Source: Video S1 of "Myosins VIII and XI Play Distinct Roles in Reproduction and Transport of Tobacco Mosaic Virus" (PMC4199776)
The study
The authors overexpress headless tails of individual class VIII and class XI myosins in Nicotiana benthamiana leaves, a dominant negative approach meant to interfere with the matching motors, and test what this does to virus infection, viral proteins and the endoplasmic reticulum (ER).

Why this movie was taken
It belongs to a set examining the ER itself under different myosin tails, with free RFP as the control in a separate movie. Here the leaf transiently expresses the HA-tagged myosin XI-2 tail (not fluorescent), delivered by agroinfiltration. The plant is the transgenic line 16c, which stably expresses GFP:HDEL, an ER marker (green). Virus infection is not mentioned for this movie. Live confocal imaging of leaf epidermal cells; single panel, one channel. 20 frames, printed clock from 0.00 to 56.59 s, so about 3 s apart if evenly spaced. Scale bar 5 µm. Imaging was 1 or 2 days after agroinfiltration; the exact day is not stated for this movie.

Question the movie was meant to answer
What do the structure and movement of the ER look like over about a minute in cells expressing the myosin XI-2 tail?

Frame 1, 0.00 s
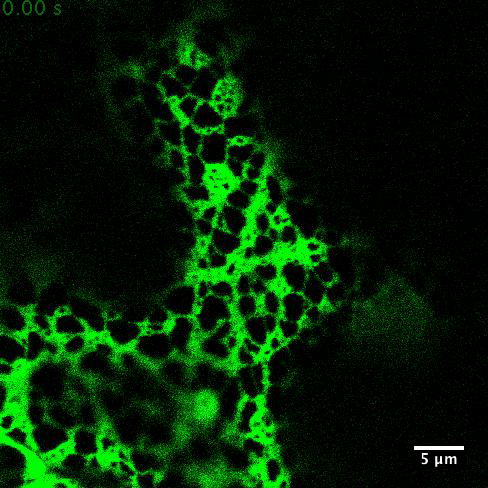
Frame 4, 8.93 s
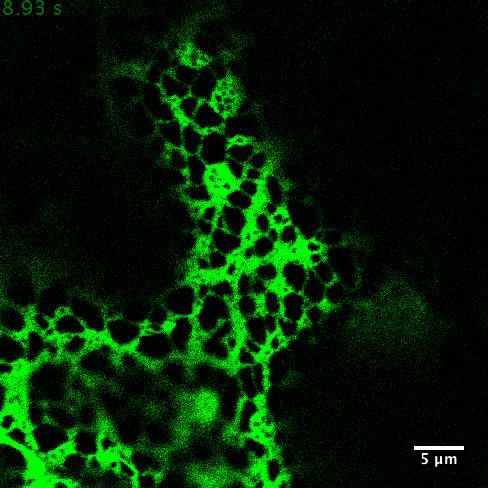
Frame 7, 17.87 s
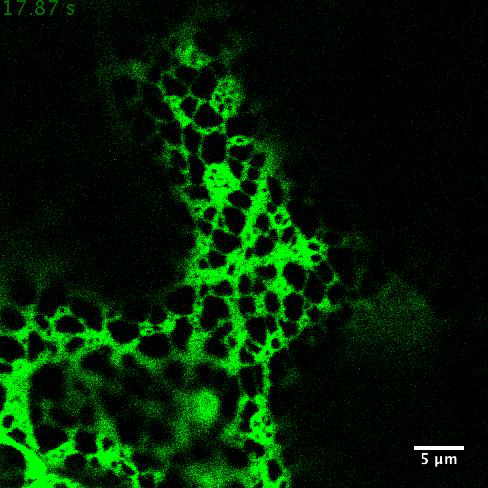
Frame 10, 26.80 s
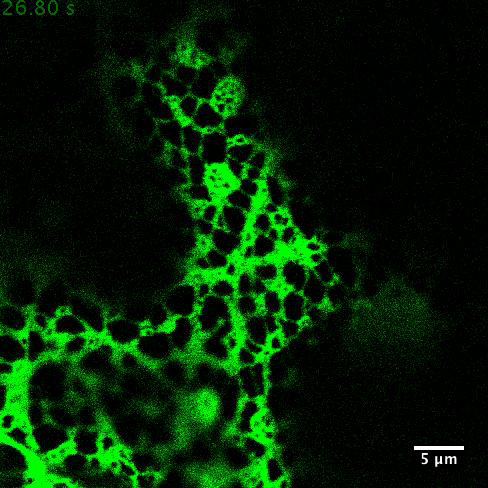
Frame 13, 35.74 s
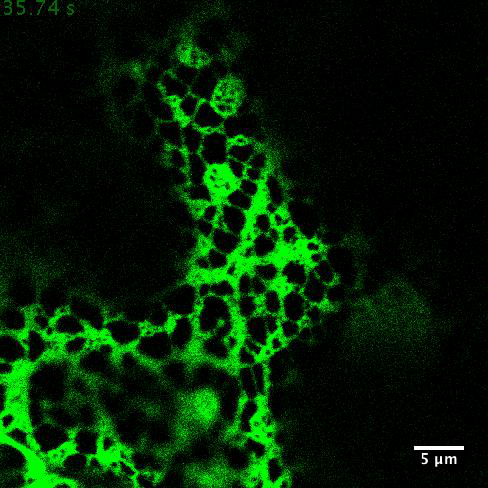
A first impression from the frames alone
The smallest ER holes outlast larger ones: submicron pores persist for 57 s while micron-wide openings fill or divide. In the frames, both patches (about 3 µm across) keep their position and larger pores (about 0.3–0.6 µm) for the whole movie. In the same interval, a roughly micron-wide opening in the side strand fills and an opening below the mesh is divided. If membrane tension and sheet spreading alone set hole lifetime, small holes would usually be expected to close first. The reverse order suggests, by inference, that the patches are a distinct ER domain with pore rims held by curvature proteins such as reticulons, or tubule knots pinned at plasma membrane contacts. The notes report the pore stability but not this inverted size order. One caution is that a submicron gap in the side strand did close, so size alone does not predict lifetime; domain identity may.

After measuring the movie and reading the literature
Small ER holes do not outlast larger ones
In one plant cell expressing a myosin tail, the tiny holes in two dense patches of endoplasmic reticulum stay put for nearly a minute, but so do almost all the larger holes around them (60 of 61), so the apparent rule that small holes outlast big ones comes from comparing them with two chosen exceptions.

The tests that would establish the proposed mechanism, reticulon or contact-site markers and faster imaging, cannot be run here; the one that can, a size-lifetime comparison, does not support the finding.

The first reader joined two sights in this leaf cell into a rule. Submicron pores in two compact, sieve-like ER patches seemed to last the movie while one micron-wide opening filled and another was divided. The inference was that lifetime runs against size and that the patches are a special domain.

Both sights are real. Drift is about one pixel, brightness is steady, no frame repeats. All 11 resolved patch pores keep place and contrast. The side-strand opening fills from about frame 8 to 15, and a bar crosses the opening below the mesh at frames 13-14.

The rule is not. After drift correction, 32 of 34 openings below 0.3 µm2 and 60 of 61 of at least 0.7 µm2 keep their contrast at the same site for 52 s (p=0.29). Overlap tracking also gives no order: lost or split 4/35 small, 7/63 large (p=1.0). An uncorrected test had favoured large openings (p=0.008); drift explains most of that and I withdraw it. So size does not order lifetime in either direction here, and the two large events were chosen exceptions.

The simplest reading is a nearly still network. Large openings are lost more often in the RFP (27/49 retained at 26 s) and XI-F (36/47) cells than here (60/61), in line with the paper's report of reduced ER motion. Against a simple version of this, small pores in RFP do not differ significantly from those here (7/9 vs 31/34), and RFP leans towards the reader's order (7/9 vs 27/49, p=0.28). Small-pore counts are too few to settle it. With one cell per condition, the myosin tail as cause is untested. The XI-K movie, also slow, has similar pored patches by eye.

A weak idea survives: patch pores may be steadier than similar pores elsewhere (14/14 vs 25/31, p=0.16), chosen after looking.

Figures 4, 5, S1 and S4 and the text mark no pores. The nearest paper, PMC4033215, already reports slowed ER remodelling with XI-2 tail. Persistent holes with reticulons at their edges are known in animal ER sheets, holes in plant cisternae have been inferred, and splitting of large polygons is expected. What is left is a description of 11 stable pores in one cell. Rank it low.

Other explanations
1. Patches are a distinct ER domain with pore rims held by curvature proteins (about 12% as the reason patch pores last). For: 11/11 patch pores (14/14 with the third cluster, <0.5 µm2) pass in every window versus 19/31 elsewhere; that count is post hoc, not tested, and dim or moving pores fail it more easily. Against: end-point comparisons p=0.16 to 0.55. Required test, reticulon or lunapark marker: cannot be run here.
2. Patches pinned at plasma membrane contacts (about 5% as the main reason). For: 0-1 px displacement. Against: most of the mesh barely moves either. Required test, contact-site marker: cannot be run.
3. Noise or display artefact (under 3%). Pores recur at the same pixels in 18 sliding windows; saturation affects depth, not position.
4. Pores closing and reopening at the same place between 3 s frames (unlikely, not excluded). Needs faster imaging.
5. Focus change behind the filled opening (about 10% for that event). Neighbouring openings stay sharp; no z-stack to test it.

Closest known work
NEAREST: PMC4033215 (opened, passages), Griffing 2014: tobacco, GFP-HDEL, myosin tails including XI-2, persistency mapping over 80 s. Same perturbation and marker; XI-2 tail slowed overall remodelling without changing the persistent regions. Differs: maps tubules, cisternae and puncta; no hole tracking in the passages read.
PMC6314542 (opened, passages), Schroeder 2019: STED, COS-7; holes in ER sheets, reticulons at edges; about half of 24 tracked holes persist, 80% of 59 with Climp63. Differs: animal cells, subdiffraction holes.
PMC13193348 (opened, passages): small holes inferred in plant cisternae; AtLNP1 matrix-like, AtLNP2 hole-poor. No hole lifetimes in the passages read.
PMC11494354 (opened, passages): liquid-network model and COS-7; small polygons shrink, large split, intermediate ones survive longest in the model.
PMC5100027, PMC6055799 (not opened, abstracts only): SYT1/VAP27 contact sites; lunaparks.
LEFT AS NEW: only a description, 11 resolved pores in two patches of one XI-2-tail plant cell holding position for about 52 s.

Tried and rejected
A local-threshold segmentation found only 38 openings and gave spurious losses in noise: rejected. Retention tolerant of 2-3 px shifts passes 67% of displaced sites at 2 px: not used. The uncorrected p=0.008 for large over small vanished after drift correction (p=0.29): withdrawn. Patch effect tried with three area limits and two patch definitions: none significant (p 0.16-0.55). Noise-only simulation: no losses above 0.12 µm2, 1 of 2 below it, and 2 false splits among the largest. Loss of contrast at an edge pore can also be dimming, as several call-12 losses sit at dim edges.

